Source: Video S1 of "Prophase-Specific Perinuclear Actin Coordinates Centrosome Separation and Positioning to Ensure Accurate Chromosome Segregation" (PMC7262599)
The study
The authors use live imaging of human U2OS cells to ask what controls the movement and position of the two centrosomes before the nuclear envelope breaks down. The cells carry an analog-sensitive Cdk1 mutation (cdk1as), which lets a drug hold them in late G2; other experiments perturb motors, microtubules and actin.

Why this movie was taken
It is the undisturbed reference, with cells cycling asynchronously and no drug arrest. Two representative cells from separate recordings are shown side by side, each with its own clock (hours:minutes) and 10 µm scale bar. White/grey is GFP-tagged alpha-tubulin, which reports microtubules and also diffuse tubulin in the cytoplasm. The cells also express RFP-PACT, a centrosome marker, but it is not shown. Frames are probably maximum projections of confocal stacks; the methods give 5 min intervals unless otherwise stated, but the printed clocks do not fit this exactly, so the interval is unsure. The last clocks read 02:32 (left) and 02:14 (right).

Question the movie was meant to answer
Where do the two centrosomes go, relative to each other and to the nucleus, in unperturbed cells around entry into mitosis, and when?

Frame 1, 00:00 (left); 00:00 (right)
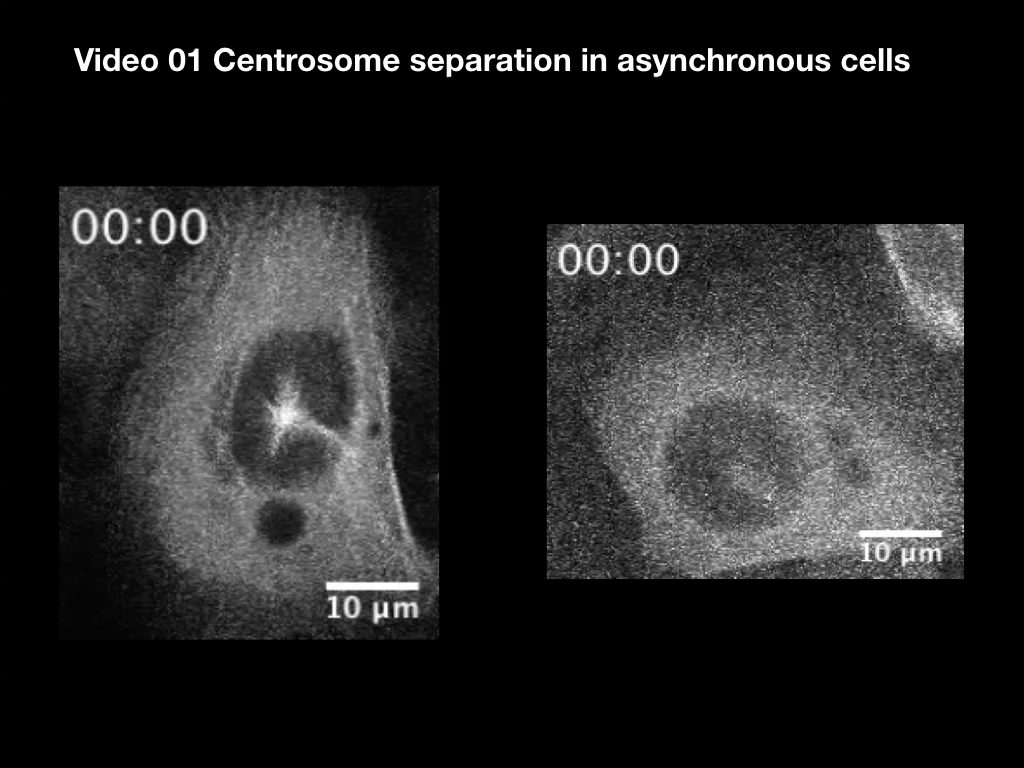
Each of these human U2OS cells should carry two centrosomes as it nears mitosis, each nucleating microtubules with their plus ends outward. Known work describes a proteinaceous linker that holds the pair together through interphase. Around G2/prophase, Nek2 helps dissolve it, and the kinesin Eg5, with cortical and nuclear-envelope dynein and actin, can move the centrosomes apart and keep them close to the nucleus. Where they sit at envelope breakdown sets the starting geometry of the spindle, and these undisturbed cells show the normal route and timing.

Both cells are still before envelope breakdown, because the nucleus excludes tubulin and stands out dark against the cytoplasm. In the left cell, microtubules radiate from one strong focus that projects onto the nucleus. Its centrosomes are therefore probably still close together, though tubulin alone cannot resolve the pair. A bright microtubule tract runs from the focus to the nuclear edge through what looks like a cleft, suggesting the aster lies in a nuclear fold. The round tubulin-free body beside the nucleus could be a micronucleus or a vacuole.

The right cell shows only a faint patch and a small bright spot about 4 µm apart over its rounder nucleus. They could be two weakly nucleating centrosomes, but a single frame this noisy cannot settle it. Two smaller tubulin-free bodies also lie beside this nucleus.

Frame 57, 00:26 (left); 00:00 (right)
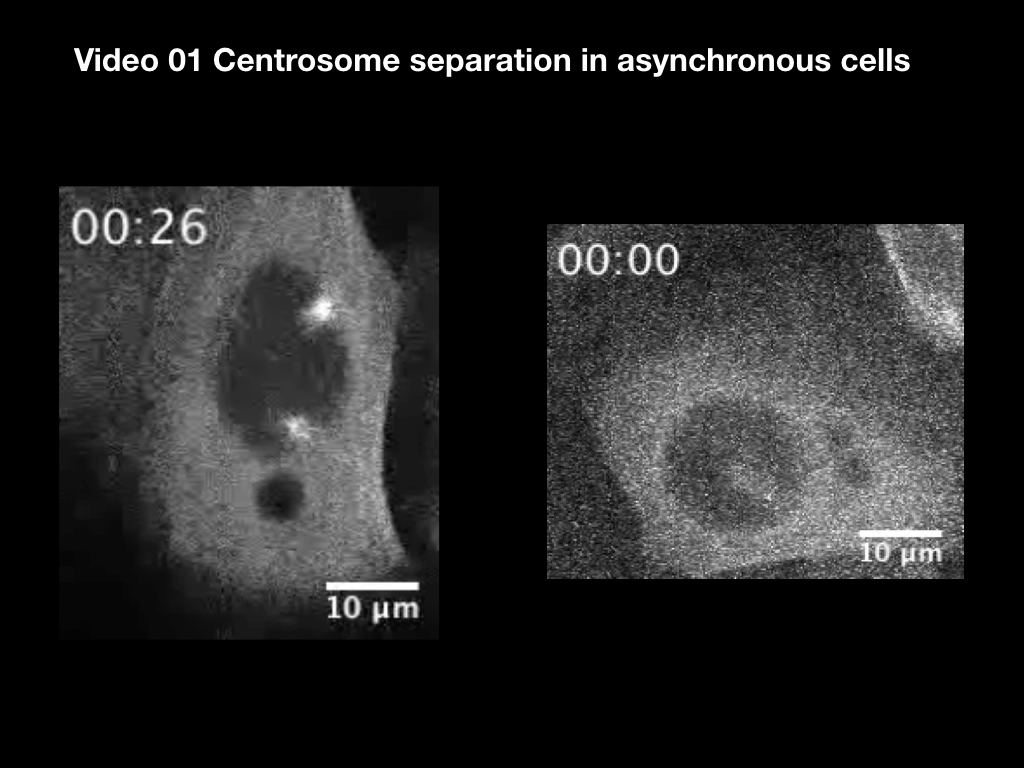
The left cell has separated its centrosomes while its nuclear envelope still holds, so separation here precedes breakdown: the nucleus still excludes tubulin at 00:26. The single aster resolves into a tight pair about 3 µm apart by 00:08, confirming that both centrosomes started close together. They then move apart fairly steadily to about 13 µm, roughly 0.5 µm/min, and end at the nuclear margin, each beside a notch in it.

Faint microtubules link the asters around 00:12, a geometry that would let Eg5 slide antiparallel fibres outward. Envelope-bound dynein probably helps keep the asters on the nucleus and could pull at the notches, but tubulin alone does not identify the motors.

The long tract and nuclear cleft disappear by 00:08, and the asters become compact with short rays. This fits the shorter, more dynamic microtubules that rising Cdk1 activity is known to favour.

The right cell's clock remains at 00:00, so its stillness carries no biological information.

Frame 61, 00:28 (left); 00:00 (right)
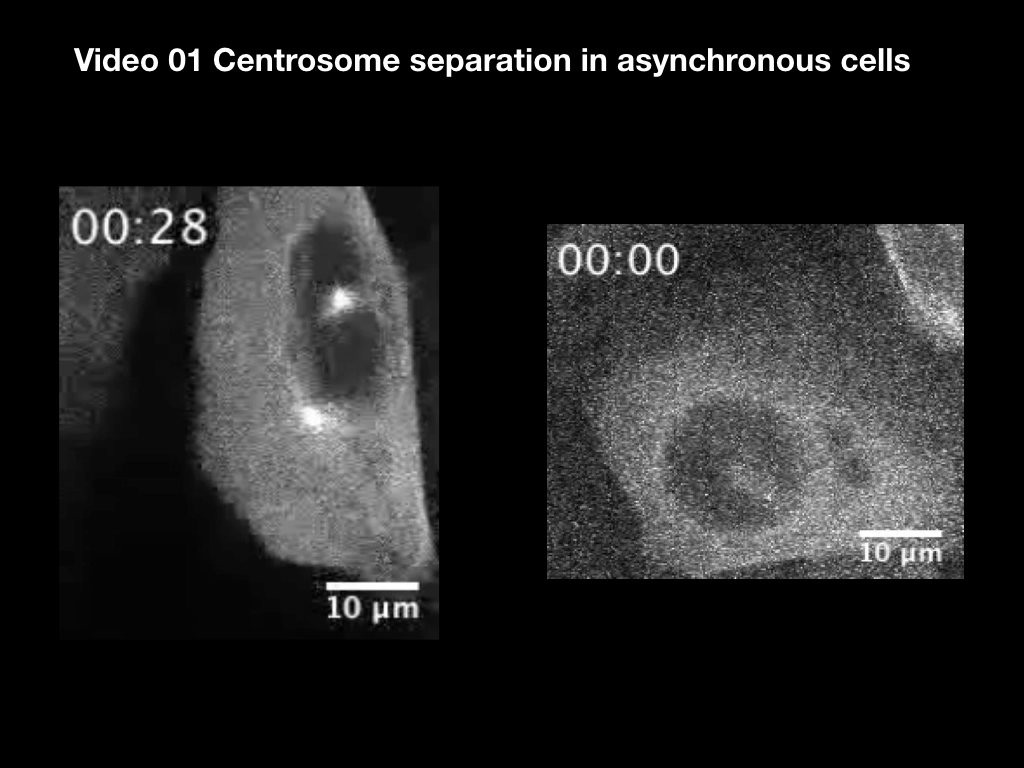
The left cell keeps its two centrosomes about 13 µm apart and on nearly the same axis, so separation has at least paused while the envelope still excludes tubulin. Their relation to the nucleus has changed. One aster now projects onto the middle of a narrower nucleus, with nuclear lobes on either side, and the other sits just off its lower end. The nucleus has therefore shifted or reshaped by several micrometres relative to the pair, which is not yet placed at opposite nuclear sides.

The lower aster is brighter, consistent with the centrosome maturation (γ-tubulin recruitment) known in prophase, though a focus change could contribute.

The cell margin has also drawn inward, as it would in early mitotic rounding. However, outline, nucleus and the round tubulin-free body (now gone) all change abruptly within two clock minutes, so a refocus or recording gap is likely, and I would not derive speeds from this step.

The right clock is still at 00:00.

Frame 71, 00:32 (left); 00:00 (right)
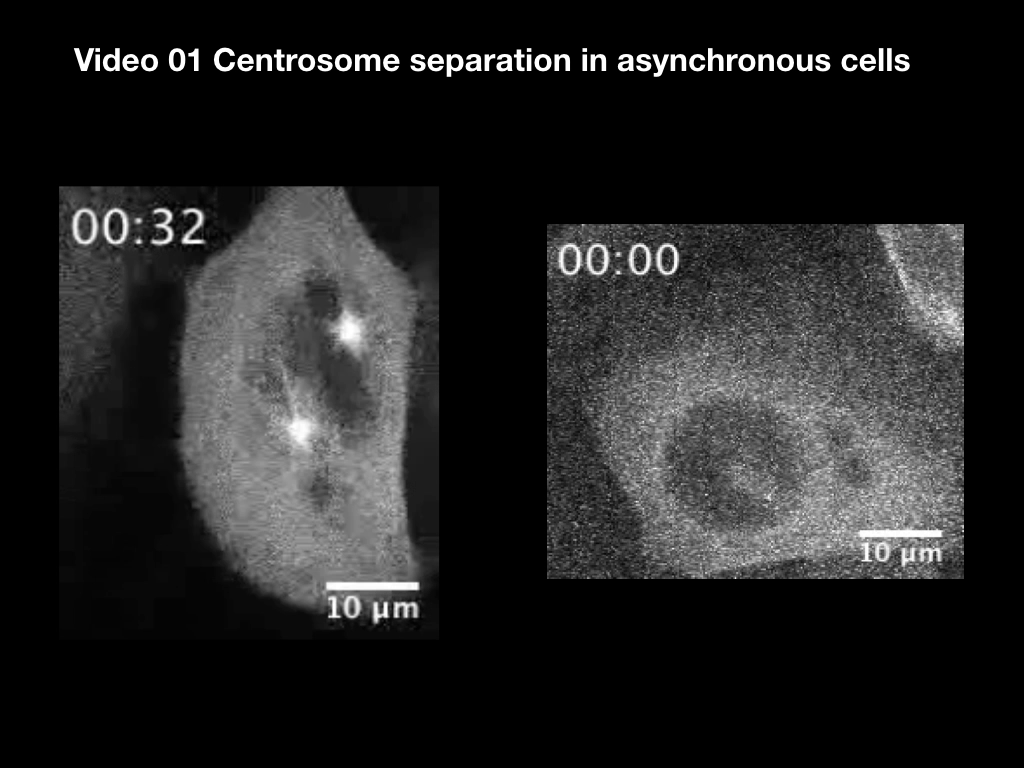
The left cell turns its centrosome pair across the nucleus, so the asters now face each other over its long flanks. The centrosomes separate no further; their projected distance drops slightly from 13 to about 11-12 µm, while their axis rotates by roughly 10-15°. The gain is therefore in alignment with the nucleus, perhaps through envelope-bound dynein and cortical pulling, although the nucleus turning or narrowing would look similar.

The nuclear region still excludes tubulin, but by 00:32 it is smaller, ragged and partly greyer. The envelope may be starting to leak, or the asters may be indenting it; a focus shift could also contribute, so I would not call breakdown yet. The lower aster sends a long microtubule bundle along the nuclear flank.

The cell bulges at its sides and base and narrows to a neck at the top, which supports the earlier reading of mitotic rounding, probably driven by cortical actomyosin and loosening adhesions.

The right clock remains at 00:00.

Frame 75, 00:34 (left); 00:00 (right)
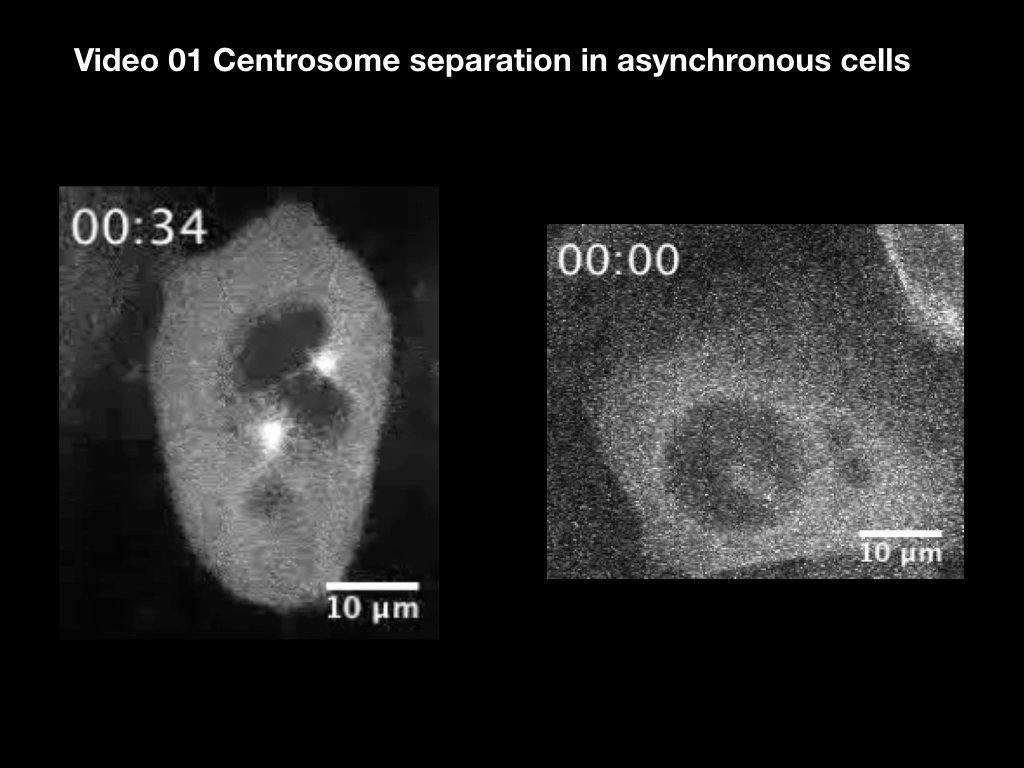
The left cell's nuclear envelope is still intact at 00:34: its tubulin-free area is again dark and sharply edged, so the greyness at 00:32 was more likely indentation or focus than leakage. The nucleus now appears as two lobes divided by a cleft, with one aster at its mouth and the other near its opposite end. A thin microtubule bundle runs from the first aster into the cleft. In other cells, dynein pulling the envelope along centrosomal microtubules makes such prophase folds, which help tear it later. That probably applies here, although an existing fold could simply be guiding the asters.

The centrosomes remain on opposite flanks, but their projected distance falls from about 12 to 9.5 µm and their axis turns by roughly another 10°. They may be drawn inward along the groove, or the pair may be tilting in depth, which a projection would shorten.

The upper neck has shrunk to a blunt point as rounding continues. The right clock stays at 00:00.

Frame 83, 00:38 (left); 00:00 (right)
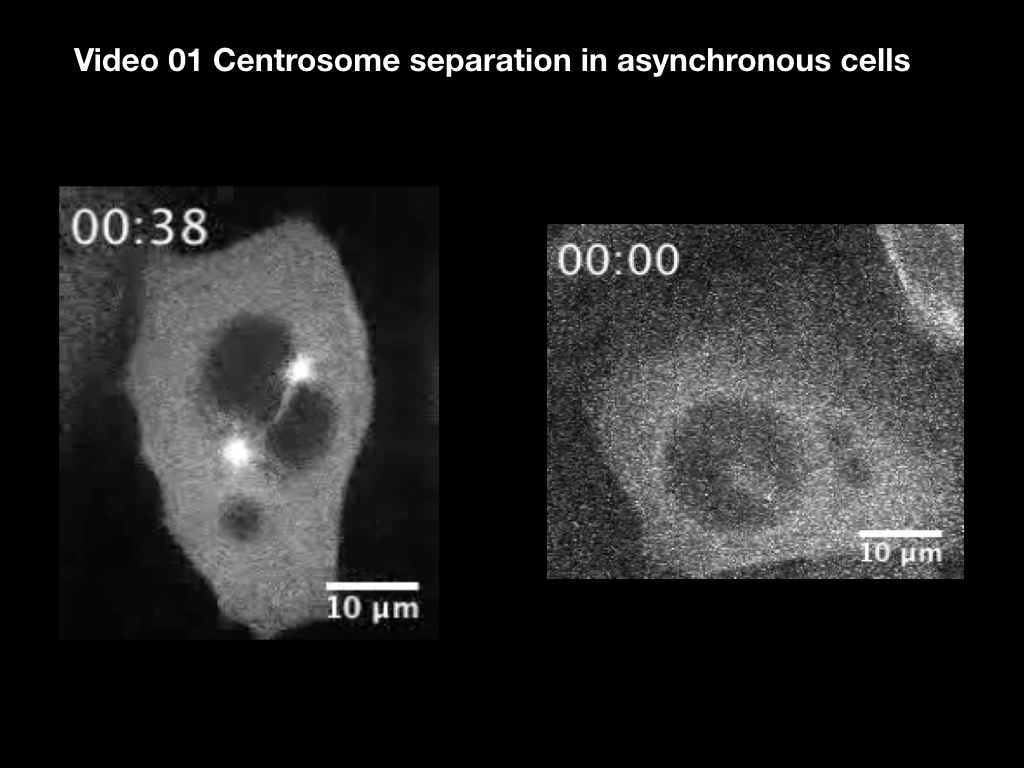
The left cell's centrosomes still face each other across the folded nucleus, now at opposite mouths of its cleft, and its envelope still excludes tubulin at 00:38. The pair stays at about 9.5 µm until 00:36, then widens to about 11 µm with almost no turn of its axis. Renewed outward sliding is possible, but so is a tilted pair levelling out, so the earlier shortening need not have been inward travel.

One aster's microtubules fork at 00:36 and are a single thick bundle by 00:38, reaching about 5 µm into the cleft but not visibly joining the other aster. The bundle probably gives envelope-bound dynein a track, or is simply channelled by the fold.

The nuclear lobes look rounder, and the tubulin-free body sharpens again below the lower aster, so it had probably left focus rather than vanished. The cell has become angular with a tapering base, so rounding is not advancing steadily as I suggested.

The right clock stays at 00:00.

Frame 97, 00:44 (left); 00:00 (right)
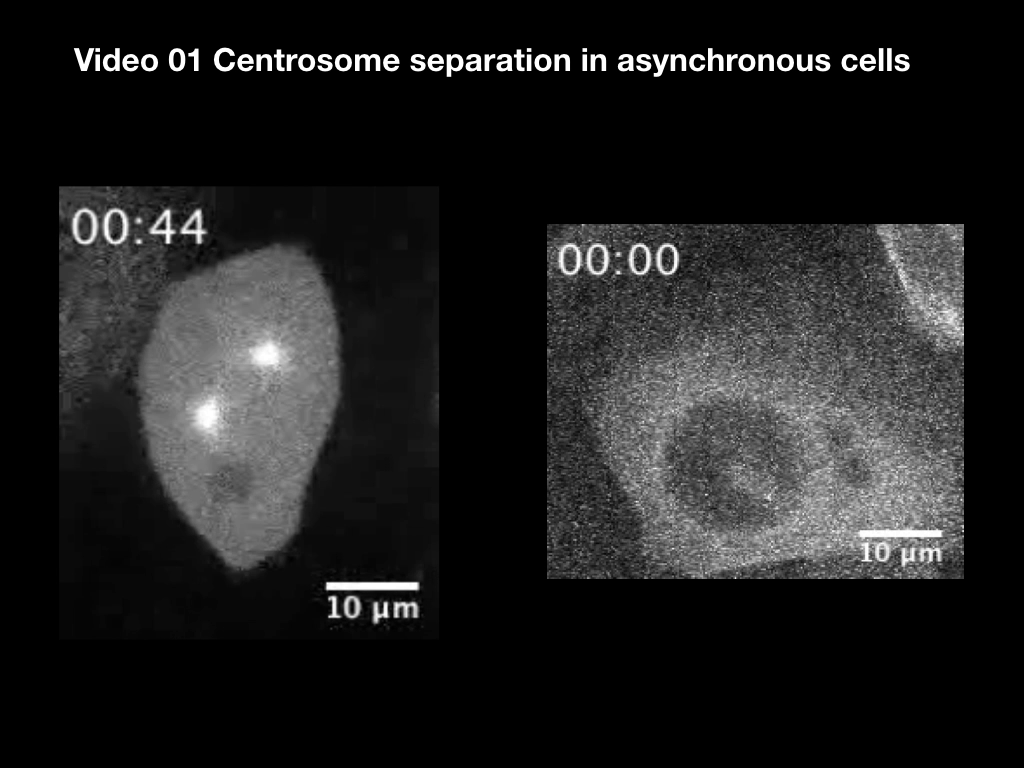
The left cell has broken down its nuclear envelope between 00:40 and 00:42, with its centrosomes already on opposite sides of the nucleus. Both nuclear lobes exclude tubulin at 00:40, are nearly as grey as the cytoplasm by 00:42, and cannot be told apart from it at 00:44. Major separation was therefore over at least 14 min earlier; the later gain was mainly in alignment across the nucleus.

Just before breakdown, a microtubule bundle spans the whole cleft between asters about 12 µm apart. At 00:42 both asters send longer rays into the former nuclear space, where they could now reach chromosomes (unlabelled here). By 00:44 the pair is about 9 µm apart and the rays are less visible. Loss of the nucleus as a spacer, with inward minus-end forces, may draw them together, though tilt or defocus could contribute.

Rounding now advances sharply as the tapered base retracts. The tubulin-free body stays dark at 00:42, so it has its own barrier, favouring a vacuole over a micronucleus.

The right clock stays at 00:00.

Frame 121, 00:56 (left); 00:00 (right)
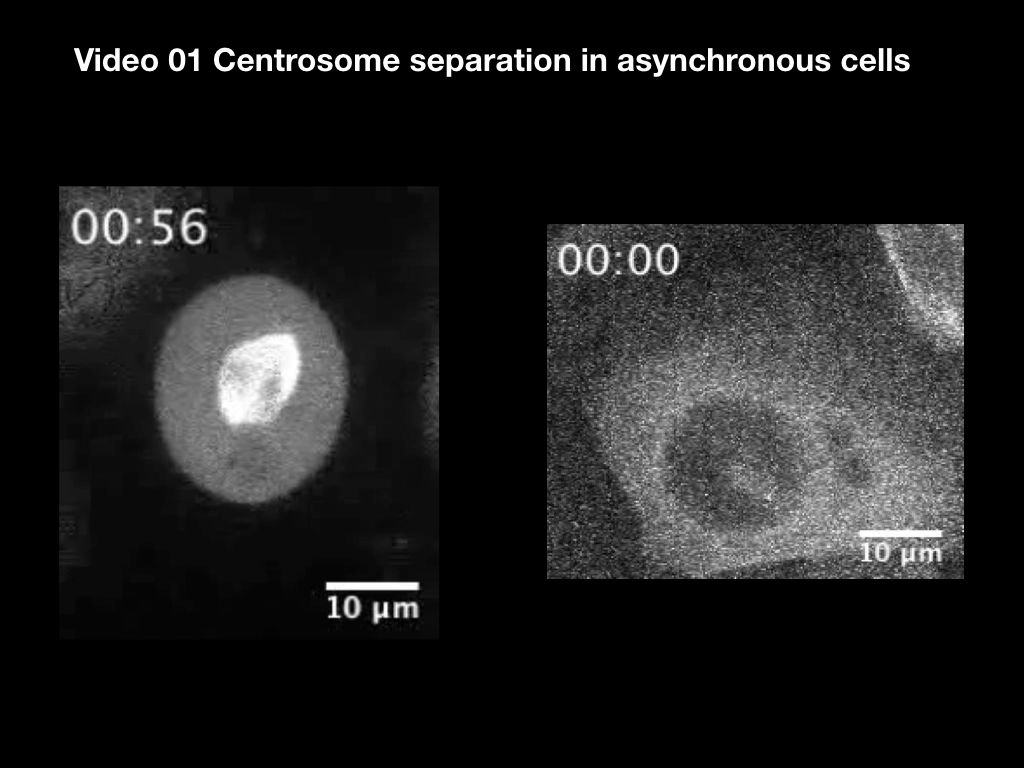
The left cell builds a bipolar spindle along nearly the same axis its centrosomes held at envelope breakdown, so the geometry set before breakdown carries through. The centrosomes first draw closer, from about 9 to 6-7 µm by 00:46-00:48, while microtubules fill the gap between them. This continued approach in brightening asters makes defocus unlikely for the earlier shortening, though tilt remains possible. Minus-end motors such as dynein or HSET probably pull inward before Eg5 sliding on antiparallel fibres balances them.

By 00:50 the two asters have merged into a spindle, which lengthens to about 11-12 µm by 00:52 and then holds. The sharp tubulin rise probably reflects microtubule nucleation near chromosomes (RanGTP, augmin) as well as at centrosomes. Darker patches inside it may be chromosomes displacing tubulin; nothing here shows alignment or anaphase.

The cell shortens from about 36 to 25 µm and becomes nearly round, making room for the spindle. The right clock stays at 00:00.

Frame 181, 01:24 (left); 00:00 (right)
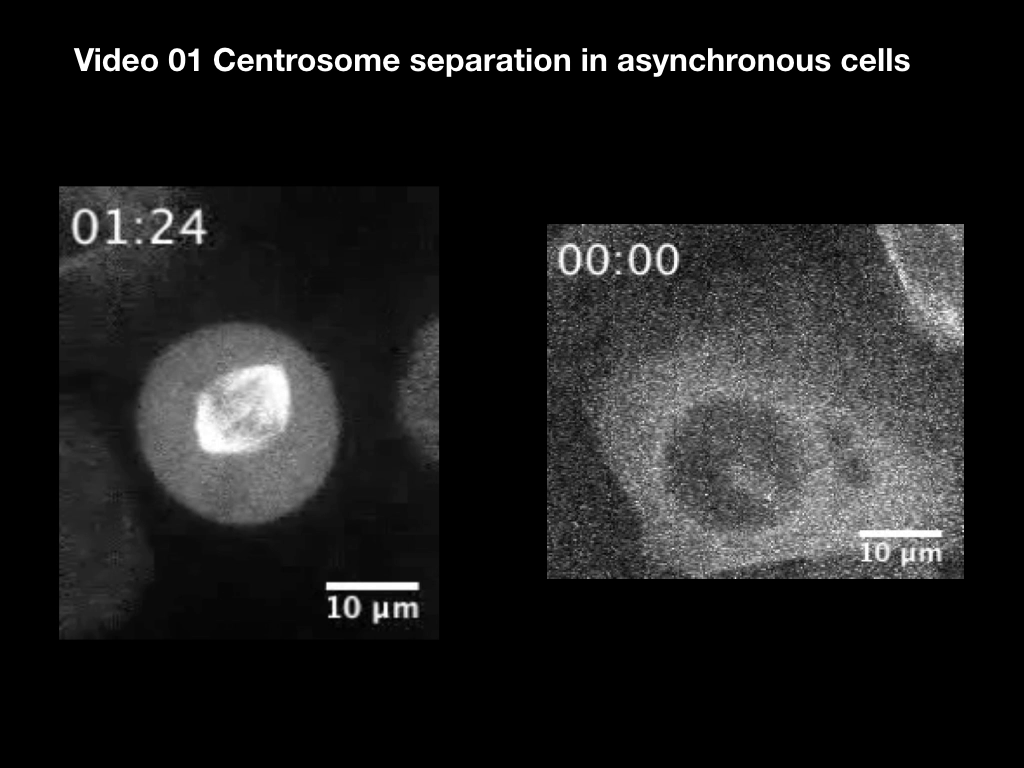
The left cell keeps a stable bipolar spindle but has not entered anaphase by 01:24, about 42 min after envelope breakdown. After a brief shortening in projection at 01:00, its poles stay about 12 µm apart, suggesting that outward Eg5 sliding and inward forces are balanced. Tubulin fills a spindle with focused poles and a dimmer, fibrous middle, where chromosomes probably sit, but their alignment cannot be read. The cell is probably still capturing and aligning chromosomes while the spindle checkpoint restrains APC/C.

The spindle rocks rather than settling: its axis swings by some 25° at 01:00, returns, then turns the other way by 01:24. It drifts up to about 3 µm off the cell centre around 01:10 and partly returns. Cortical dynein pulling on astral microtubules could do this, though tilt in depth contributes. Thus the inherited axis is a starting direction, not a fixed one.

The cell completes rounding, from about 25 × 21 µm to a 22 µm circle, mostly by 01:10. The right clock stays at 00:00.

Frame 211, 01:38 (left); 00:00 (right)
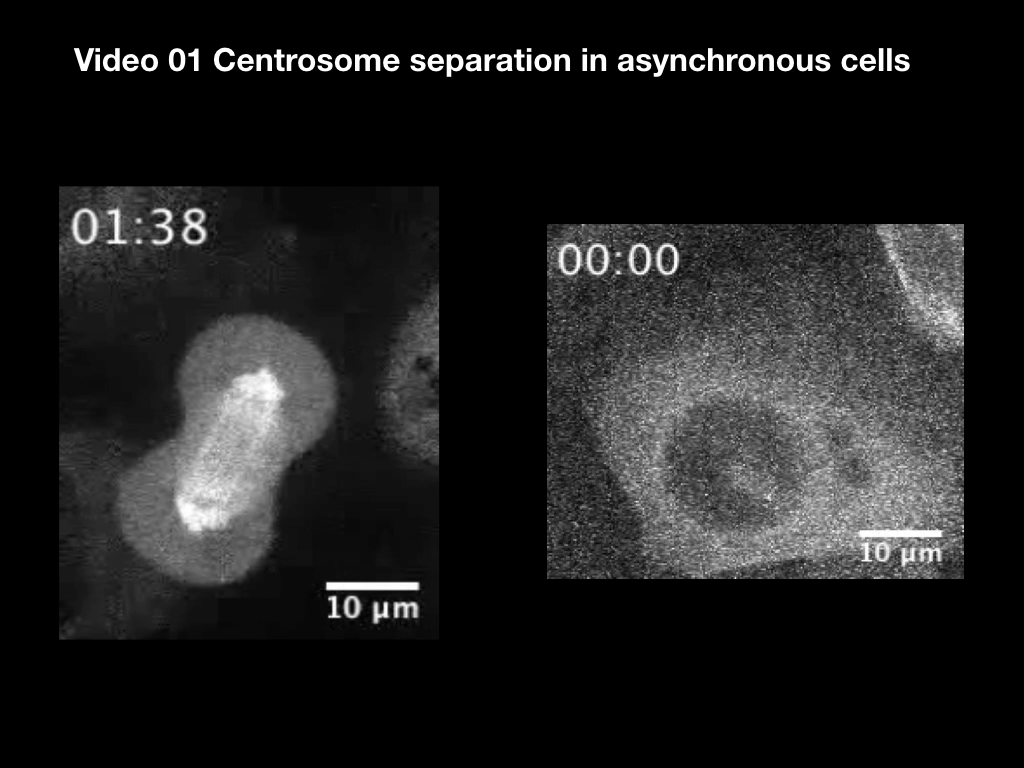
The left cell enters anaphase between 01:32 and 01:34, about 50 min after envelope breakdown, and is already cleaving by 01:38. Its spindle holds at about 12 µm until 01:32, then lengthens to 16-17 µm by 01:34 and 18-19 µm by 01:38, as tubulin gathers toward the two poles and leaves a paler, fibrous midzone. This suggests APC/C has been released, so separase can cut cohesin and Cdk1 activity falls, although the separating chromosomes are unlabelled. Anaphase B probably combines midzone sliding with cortical dynein pulling on the poles. The fastest step, roughly 2 µm/min, comes first.

The cell is still nearly round at 01:34, but by 01:38 a furrow across the spindle midzone narrows it to about 12 µm between two similar lobes. In other cells, centralspindlin and Ect2 activate RhoA there to build the actomyosin ring. As the cell elongates, the axis swings by 25-30°, back through the direction inherited from envelope breakdown and about 20° past it, so the division axis is close to, but not fixed by, the prophase centrosome axis.

The right clock stays at 00:00.

